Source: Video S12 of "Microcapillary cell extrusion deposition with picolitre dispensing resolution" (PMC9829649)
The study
The authors build a piezo-driven dispenser that pushes a steel plunger stepwise inside a pulled glass microcapillary (about 3.6 pL per step for a simple liquid). They film how liquids, cell suspensions and dense cell pellets behave in the tip and on leaving it.

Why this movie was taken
It is one of a set comparing tip sizes and step numbers for pellet extrusion. 3T3 mouse fibroblasts, centrifuged into a pellet and back-filled into the tip, are injected into a liquid bath (PBS, according to the methods). Here the tip has an inner diameter of about 32 µm and each actuation is 250 steps; a second actuation follows the first by about 10 s. Single-panel transmitted-light side view, no fluorescent marker; the tip enters vertically from the top. No clock or scale bar is printed; frame interval not stated.

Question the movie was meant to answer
How do cells leave this tip during an actuation, and where do they go in the surrounding liquid afterwards?

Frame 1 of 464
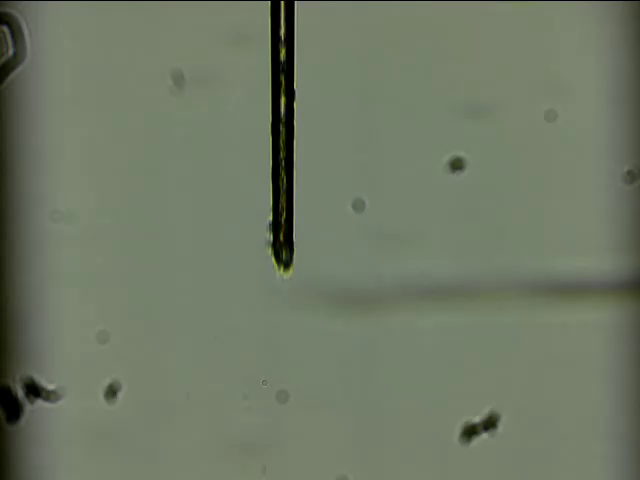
The system is a dense pellet of 3T3 mouse fibroblasts held in a glass microcapillary whose tip opens into a PBS bath. These cells normally spread on a surface, but once detached they round up as their cortical actomyosin contracts, typically to about 15 µm. An opening of about 32 µm would therefore pass roughly two cells abreast. In a centrifuged pellet the cells touch with little liquid between them, so plunger force should pass through soft, deformable and perhaps mutually sticky cells as well as through fluid.

At the simple-liquid calibration, 250 steps would displace about 0.9 nL, in principle enough for hundreds of cells, though pellet compression or jamming could reduce or delay output. The experiment asks whether cells leave singly, as a plug or as a stream, and whether they then disperse or sink, cells being slightly denser than PBS.

For now the pellet is at rest. The lumen has a mottled, refractile texture consistent with packed cells, although the dark glass walls hide individual ones, and no cells trail from the opening. A little material clings outside the tip, perhaps cells or debris from loading. The scattered round bodies and clumps, many out of focus, predate this actuation as far as the frame shows and should not be counted as its output.

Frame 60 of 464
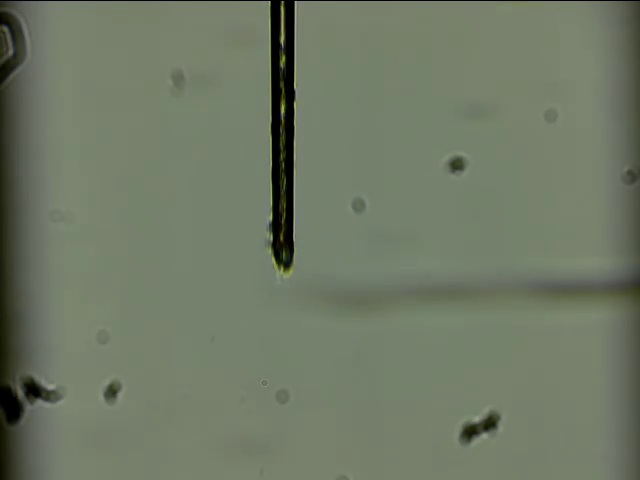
The pellet is still holding at the tip, but it is not wholly still inside. No fibroblast leaves the opening, and the column next to it hardly moves, while the upper visible part creeps downward by about a third of the tip's outer width. The column is therefore shortening, as if cells pack more tightly behind a nearly jammed end. Because the opening is wide enough for a rounded 3T3 cell, size alone is not what keeps cells in. Wall friction and contact between packed cells probably do. Gravity on the cells or leftover plunger pressure could drive the slow packing, and the frames cannot separate them.

The scattered bodies and clumps give a useful control. A free 15 µm cell would sink in PBS at several micrometres per second, yet none visibly shifts, so they are probably attached to the chamber window or lie outside the bath. A few tiny specks below the tip do change position, probably suspended debris. The bath near the tip shows no obvious bulk flow that would carry emerging cells.

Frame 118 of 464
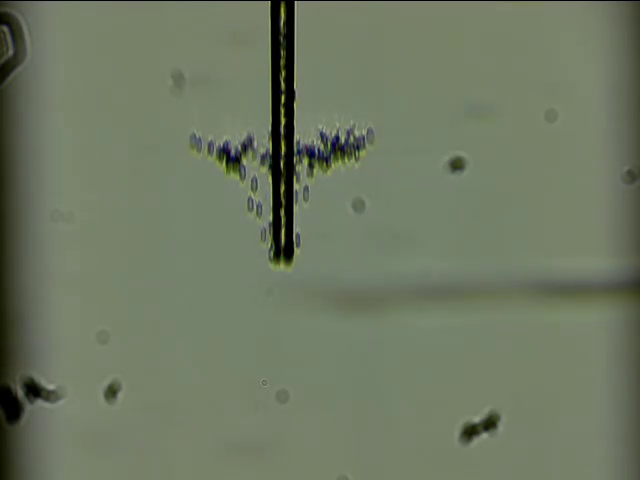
The first actuation has pushed fibroblasts out in a brief burst, and the pellet breaks up as it leaves: dozens of separate bodies appear, with darker overlapping clusters, instead of a coherent plug. The glass edges blur abruptly for 15 frames, so the piezo drive shakes the capillary while cells come out. The material clinging to the outer wall is swept off at once, so the first few bodies may come from there. Contacts between packed cells seem weak enough for flow to pull most apart.

The released cells never travel below the opening. They crowd around the rim, turn straight back up the outside of the glass and spread sideways into two wings about five tip widths above it, leaving a few stragglers beside the shaft. Because no cell goes down first, a jet rebounding from an unseen floor fits poorly; passive transport by fluid circulating up the shaft is likely, since fibroblasts cannot crawl this far so fast. Motion fades within about ten frames of the shaking's end, and the wings then barely shift.

The cells share one elongated orientation, probably an optical effect. Inside, the lumen looks clearer, perhaps because fluid partly replaced the pellet, and its remaining texture now slides steadily toward the tip, so the column keeps moving after the burst.

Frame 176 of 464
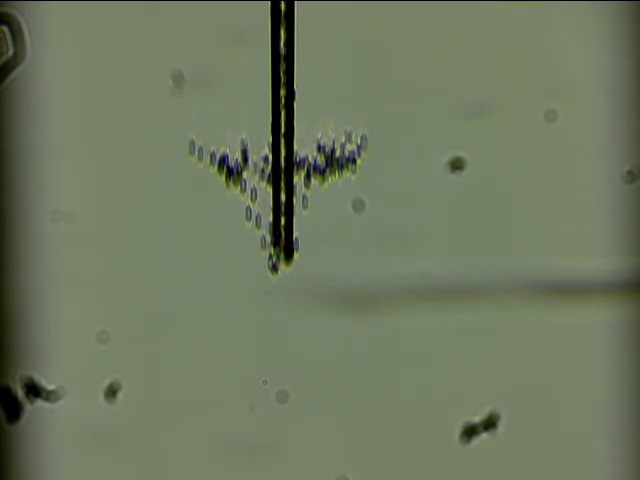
The released fibroblasts have entered a slow settling phase. The wings and the stragglers below them drift gradually downward with little change in arrangement, while the fixed background bodies stay put, so this is real movement in the bath. Gravity acting on cells slightly denser than PBS is the likely driver, and the drift makes firm trapping at a liquid surface less likely. Crowded parts of the wings descend about one and a half times as far as the outermost single cells, as expected if neighbours drag fluid down together. A slight inward shift of one wing end suggests weak residual circulation too.

Beside the glass, a cell near the opening lags, probably through wall drag or weak adhesion. On the opposite rim, a small cluster gradually builds up and hangs below the edge. Two sources are possible: cells sliding down the outer wall, and the lumen, whose texture keeps sliding toward the tip by more than a tip width with the drive off. That movement makes slow leakage of cells a likely contribution. No second burst occurs, and the cells' elongated outline persists, supporting an optical origin.

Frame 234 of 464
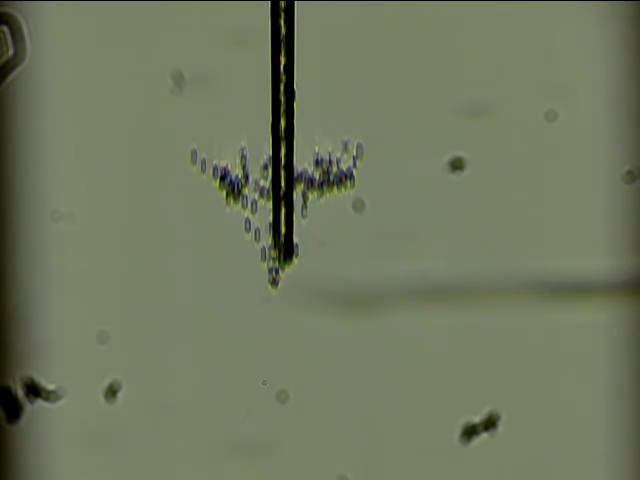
The released fibroblasts keep settling as a loose group, with no second burst yet. Both wings sink while largely keeping their pattern, so the cells neither scatter nor gather into one aggregate. That fits their size: Brownian motion hardly moves a body this large, and a suspended cell has nothing to crawl on, so gravity and fluid drag decide where it goes.

The dense middle of each wing again descends further than the outermost cells, supporting collective settling, and the wing tips draw slightly inward. Cells against the glass lag most: on one side the wing is closing on a straggler beside the shaft, probably slowed by wall drag or weak contact.

At the rim, the hanging cluster lengthens into a short chain, its lowest cell dropping about as far as the free cells do, so it is not held rigidly. The texture inside the lumen again slides toward the opening, nearly twice as far as the densest wing regions fall. The chain is therefore probably fed at least partly from inside, with cells sliding down the glass as a second source.

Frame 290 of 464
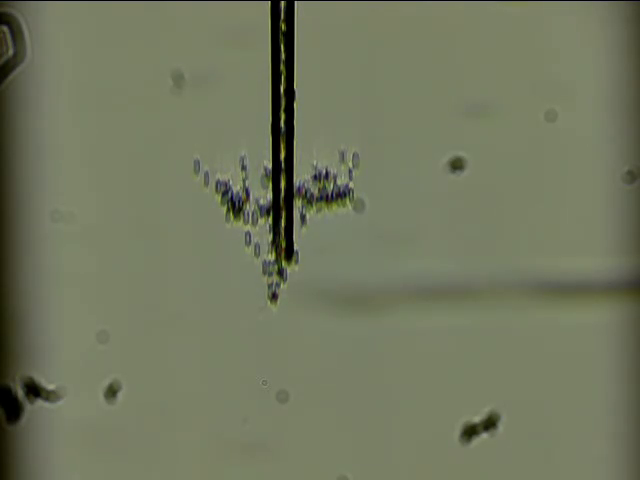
The released fibroblasts are still settling at a nearly steady pace, without a second burst, and crowding continues to set their speed. The dense middle of each wing and the group below the rim fall furthest, while the outermost single cells drop roughly two thirds to three quarters as far. Fluid dragged down by one sinking cell carries its neighbours, so a crowd falls faster than a lone cell. The wing tips also edge inward again; fluid drawn in behind the sinking crowd could explain this as well as leftover circulation from the burst.

At the rim, "hanging" now looks like the wrong word: the lowest cells sink about as fast as the densest wing regions, and more cells string out loosely behind them, so this is probably a slow stream falling free. Two sources probably feed it. Stragglers beside the shaft descend toward it from outside, and the column inside the lumen keeps advancing toward the opening by more than a tip width over this interval. The cell on the opposite rim lags most, consistent with wall drag or weak adhesion.

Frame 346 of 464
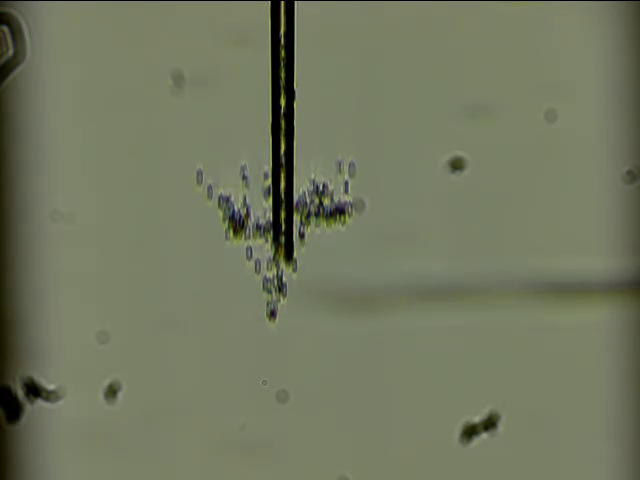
The released fibroblasts are still sinking under gravity, and there is no second burst, but the lumen is not at rest. Its texture keeps sliding toward the opening at an almost constant rate, faster than any free cell falls. The plunger therefore delivered most cells in one burst, and a slow drain has probably continued since. A steady rate fits the weight of the column or a small height of liquid better than a compressed pellet relaxing, which should slow down, though the frames cannot prove it.

The dense wing regions and the stream below the rim again descend about one and a half times as far as the outermost single cells, so crowding remains the main influence on their speed. Neighbouring cells keep almost the same spacing, as expected in slow viscous flow, and the wing tips still edge inward.

Two stragglers outside the glass have now sunk to about rim level beside the stream, so cells expelled earlier join it as well as any that drain out. The cell on the opposite rim has slipped to just below the edge, falling somewhat less far than the outermost free cells. Firm adhesion is thus unlikely, and its earlier lag probably reflected wall drag or brief weak contact.

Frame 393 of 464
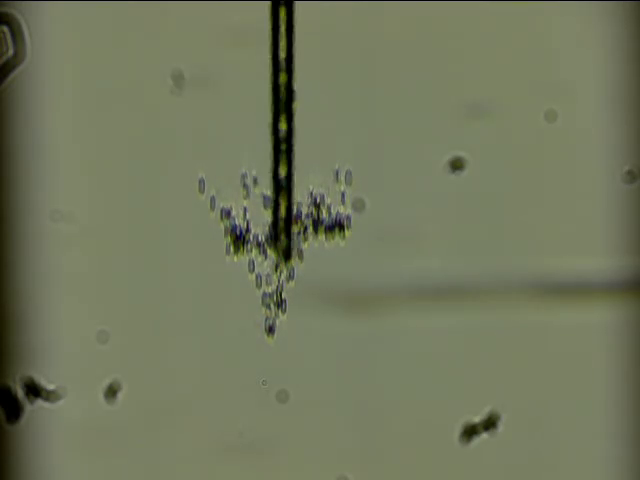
The pellet is probably just starting its second discharge. For most of the interval the lumen keeps its fine mottled texture, which slides slowly and steadily toward the tip as before; then, only in the last frame, it breaks into coarse, smeared light and dark bands and the glass edges blur, while the free cells and background bodies stay sharp. Shaking of the capillary by the piezo drive, rapid movement of the packed cells, or both would explain this. The edges blurred in the same abrupt way during the first burst. No new fibroblast can yet be picked out below the opening, so the drive has started before it has visibly delivered cells.

Outside, one straggler that had been sinking beside the shaft abruptly sits further from the glass, probably pushed aside by the vibrating wall or the fluid around it. Its easy displacement argues against firm adhesion. The wings are not yet disrupted: until now the dense regions and the stream below the rim kept settling about one and a half times as far as the outermost cells, with the wing tips edging inward.

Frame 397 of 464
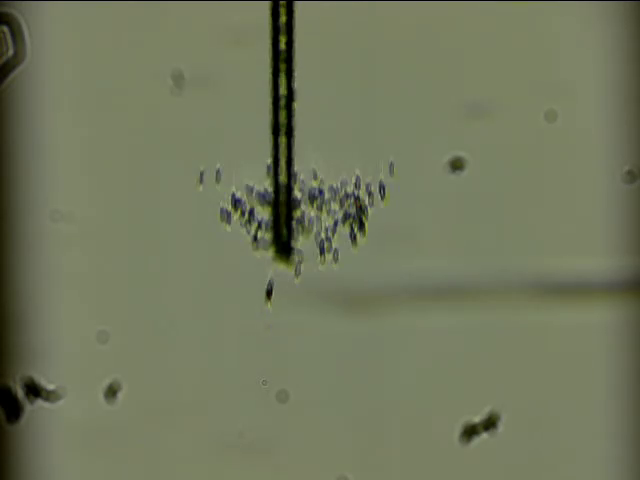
The second actuation is now stirring the bath strongly, and it pulls the free fibroblasts up toward the tip before driving them outward. The stream below the rim narrows onto the tip axis and empties upward, cells nearest the rim leaving first; the lowest cell holds at first, then rises too. Meanwhile the wings loosen and spread, most clearly on one side, where cells move outward and up.

A jet from the opening should push cells below it away, so upward entrainment points instead to circulation along the outside of the glass, probably streaming driven by the vibrating capillary. That weakens the floor-rebound idea for the first burst. Some stream cells could have been sucked back into the lumen, though crowding beside the shaft favours passage outside.

The lumen shifts from coarse bands to longer streaks and dark material blurs the rim, consistent with moving pellet, but newly expelled cells cannot be told from recirculated ones.

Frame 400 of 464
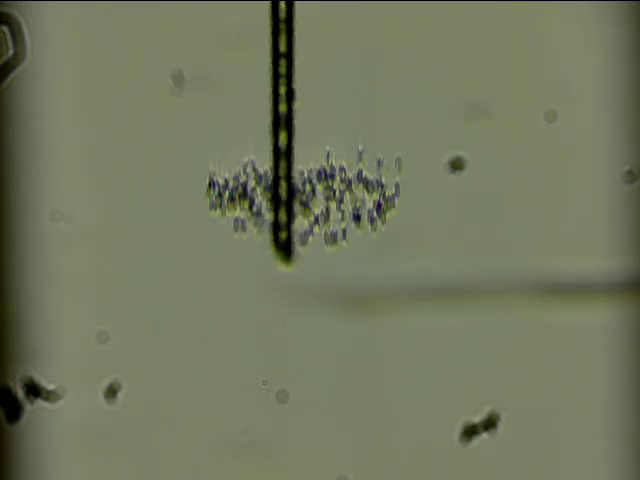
The second actuation has probably now delivered new fibroblasts, and the same circulation carries them away from the tip. The last cells below the opening rise to the rim, pass up both sides of the glass and join the cloud, leaving the bath beneath empty. The cloud also looks markedly more crowded than those few risers would explain, especially beside the lower shaft, where many cells appear while dark material blurs the rim. Unstacking of overlapped cells could account for part of the rise, and old and new cells are mixed beyond telling apart.

At mid-height, cells on one side travel outward, while a few at the upper edge of that wing move in toward the shaft. Inflow from below and above with outflow between suggests paired vortices around a vibrating capillary, better than a simple rebounding jet, and would explain the wings left by the first burst. The cells spread mostly as separate bodies, again indicating weak contacts, and the rim smudge shrinks, so output may be tapering.

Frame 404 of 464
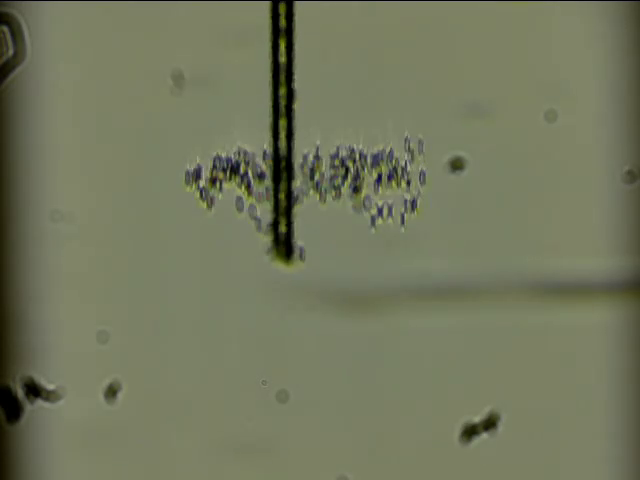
The pellet is still discharging: fibroblasts emerge a few at a time and turn straight back up the outside of the glass. The bath below the tip was already empty, yet faint bodies rise beside the lower shaft and a distinct cell then sits against the rim, with others trailing above it on the opposite side. These most likely came from the lumen, which makes the case for fresh output much stronger. The earlier suggestion that output was tapering now looks premature. The lumen's changing texture fits a column still moving.

Once level with the cloud, cells leave the shaft and move outward, so both wings lengthen while their lower edges rise. Cells near the shaft are replaced from below, consistent with continuing vibration-driven circulation. Some bodies look larger and blurred, probably because they lie at other depths; the wings may therefore be a ring around the capillary seen edge-on. Most cells still separate readily.

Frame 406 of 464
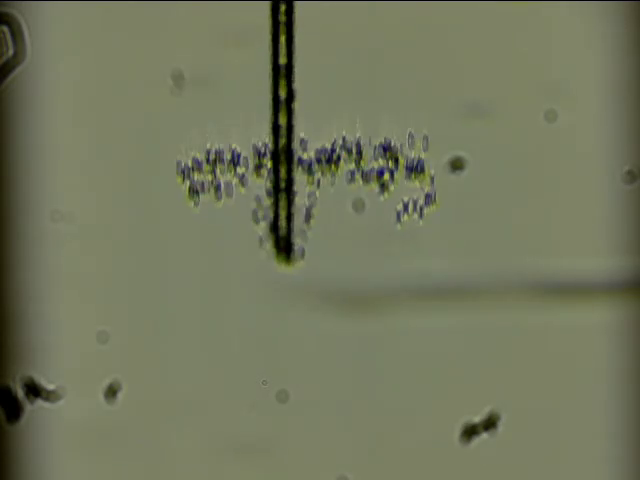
The pellet is still feeding fibroblasts into the bath, and the circulation around the glass carries them up and out within a frame or two of emerging. Dark material briefly bulges from one side of the opening, then is gone while a cell sits beside the rim, probably a fibroblast leaving the lumen and turning upward. This strengthens the case for fresh output. The bath below stays empty, so the supply is not recirculated from there.

Sparse trails now climb both sides of the lower shaft, so cells leave singly or a few at a time, as a bore about two cells wide would favour. The similar trails on both sides support flow all around the capillary.

At wing level, cells move outward fastest along the lower edge and more slowly at the upper outer edge. This shear fits a vortex and stretches the wings, opening gaps between cell groups. The round body exposed under one wing is a fixed background object, not a released cell.

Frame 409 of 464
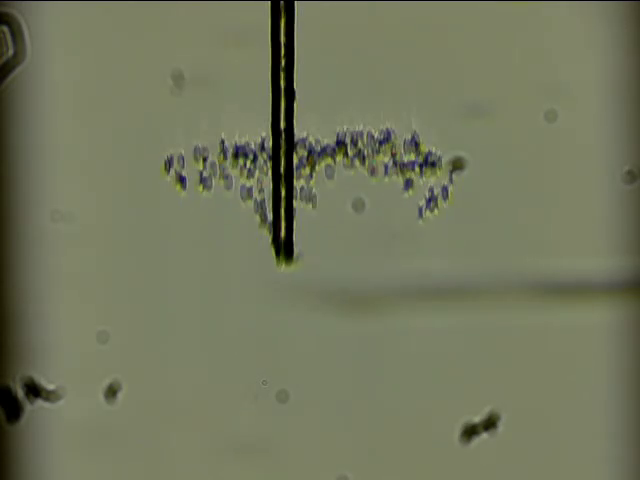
The second discharge has probably just ended, leaving its fibroblasts as two wings joined by thinning trails beside the glass. Until near the end, cells still climb both sides of the lower shaft; in the last frame the glass edges sharpen abruptly and the lumen's coarse bands give way to a thin clear line. This suggests the piezo drive has stopped. Because the bands vanish together with the blurred edges, they came at least partly from vibration, so earlier notes relied on them too much as evidence of a moving column.

The final cells have mostly joined the wings on one side, while a short trail remains on the other; no distinct cell sits at the rim, only a faint smudge. The wings kept lengthening outward through this interval. With cells this small in a watery bath, viscosity should damp the circulation very quickly, leaving gravity to take over. Wings plus stragglers repeat the first burst's pattern, suggesting that the flow geometry determines where cells go.

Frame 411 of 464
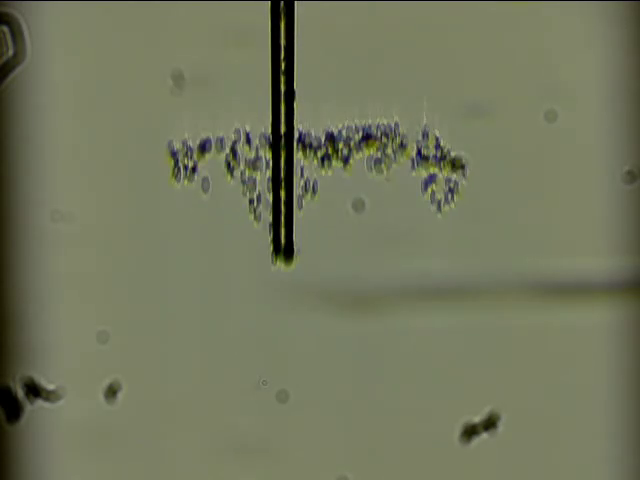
The drive has stopped, but the circulation it set up still carries the fibroblasts. The glass stays sharp, as it did as soon as the first burst's shaking ended, and cells then also kept moving for several frames. Cells this small have almost no inertia, so it is the stirred fluid that coasts. The trails beside the shaft keep peeling outward into the wings, while small bodies appear low against the glass and at one side of the rim. These are probably a few last cells leaving the lumen, or cells that vibration had blurred and that now become visible.

The flow now rearranges the wings more than it lengthens them. On one side, inner cells move outward and crowd against a nearly stationary tip; on the other, a gap opens as the outermost group pulls ahead, its lower cells shifting outward. Uneven transport of this kind fits the proposed vortices, since drifting cells simply follow the local fluid. The gap also shows that contacts between cells hold the wing together weakly, if at all.

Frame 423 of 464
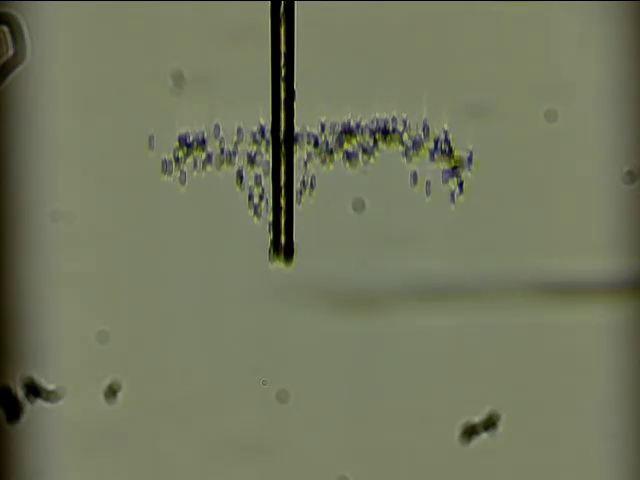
The second burst is over, and the circulation around the glass is dying away, leaving the fibroblasts suspended in two wings. Most rearrangement comes early: cells close the gap in one wing, while the outer group's lower cells shift outward and up. Motion then slows to a gentle outward drift, led by a single cell at the opposite wing tip. It fades over roughly as many frames as after the first burst, which fits stirred fluid losing momentum to viscosity once the drive has stopped. The cells have too little inertia to coast on their own.

The trails beside the shaft hold nearly still and receive no obvious new cells from below, so upward delivery has ended. Inside, the lumen texture slides slowly toward the tip again, as it did between the bursts, so a slow drain may be resuming. Small bodies remain at the rim and low against the glass, probably cells left behind in slow fluid or newly drained.

Sinking is not yet clear, probably because this interval is short and residual flow still competes with gravity. The closing gap shows cells carried together, not necessarily adhering.

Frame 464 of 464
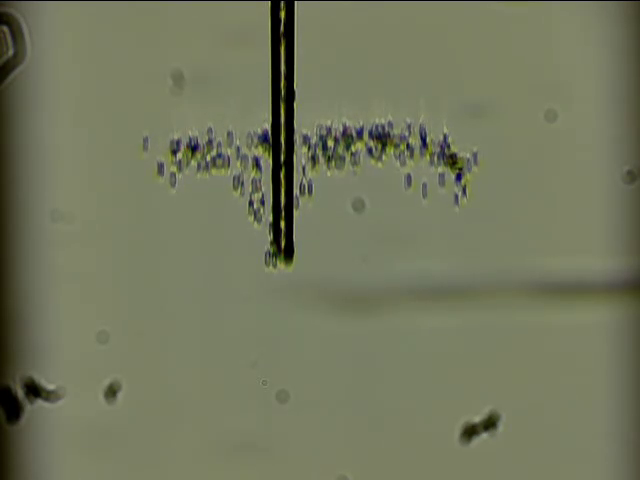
The second batch of fibroblasts has passed from stirring to settling. Dense wing regions and the trails beside the shaft sink slightly but steadily, while the outermost cells fall less, again consistent with neighbours dragging fluid down together. Residual circulation is not quite gone: both wing tips creep outward, while a few loose cells under one wing move toward the shaft.

At the rim, a body that overlapped the glass separates into two rounded cells, which ease sideways and slightly down. Firm adhesion there is therefore unlikely. The lumen texture slides toward the opening by about a tip width meanwhile, as it did between the bursts, so slow drainage is a likely source; cells slipping off the outer glass are another.

Across both actuations, most cells leave this tip in bursts, separate readily and are swept up around the glass into wings, with no plug dropping below; between bursts a few probably drain out slowly and sink from the rim. Probably vibration-driven flow sets the first positions of the burst cells, then gravity takes over. Separate, rounded outlines do not show whether the cells remain viable.

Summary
The plunger drives packed 3T3 fibroblasts out of the capillary, fluid flow distributes them, and gravity then moves them down. The pellet holds through frame 71, though its upper part creeps and the column shortens. The glass shakes for frames 72–86, and by 118 dozens of released cells form two wings around the shaft, above the opening. Through about 390 they sink, crowded regions falling about one and a half times as far as outlying single cells, probably because neighbours drag fluid down together. Over the same period the lumen contents slide steadily toward the tip, in total about six to seven tip widths, so a slow drain probably feeds the cells that fall from the rim.

The second actuation shakes the glass for frames 393–408. By 397–400 the flow lifts earlier cells from below the rim into the cloud, and at 404–406 fibroblasts probably emerge a few at a time and turn up the outside of the glass. The fluid coasts until about 423, and at 464 a cloud covering roughly twice its earlier area is settling. Circulation driven by the vibrating capillary is the best explanation, though unproven. There is no printed clock; if the bursts are about 10 s apart, the movie runs at very roughly 30 frames per second and each burst lasts about half a second.

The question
The movie answers this largely. Where cells go is clear: burst cells turn at the rim, rise along the outside of the glass, spread into wings above the opening (118, 234, 406, 464), then sink as a loose group. No cell is seen driven downward by either burst. The second actuation also lifts earlier cells from below the tip, so both batches mix (397–400).

How cells leave is less clear. Most come in bursts, separating at or soon after exit, and probably emerge singly or a few at a time late in the second (404–406). Between bursts, steady movement inside the lumen makes slow leakage likely, but cells sliding down the outer wall also join the stream, so the share of each is unknown. Dark walls, rim blur and recirculated cells hide the exit itself and the number per actuation.

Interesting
1. The capillary's shaking probably moves the cells more than the plunger's jet does. Flow starts and stops with the blurred glass edges, and in another movie of the set, with a different tip, bath cells move while the glass is blurred although none emerge. The direction is unexplained: streaming from vibrating sharp edges elsewhere shoots a jet away from the tip with a vortex on each side [PMC7345500], whereas here fluid below is drawn up. Run the drive with the plunger disconnected beside beads to map the flow, then measure membrane leakage and later attachment, since earlier cells pass through it twice.

2. The lumen keeps advancing with the drive off, at a nearly constant rate and faster than free cells sink. Weight of the column or a height of liquid fits better than a relaxing pellet, with moderate confidence. Vary the liquid height, and track dye and nuclear-labelled cells in the lumen.

3. Dozens of cells seem few for 250 steps: about 0.9 nL of tightly packed 15 µm cells would hold several hundred. The projected area after the first burst equals only some fifty isolated cells, a minimum because cells overlap. Liquid might pass between jammed cells, or the pellet might compress; its slow shortening before the first burst fits compressibility. Confidence is low, as the calibration used simple liquid. Count labelled cells per actuation.

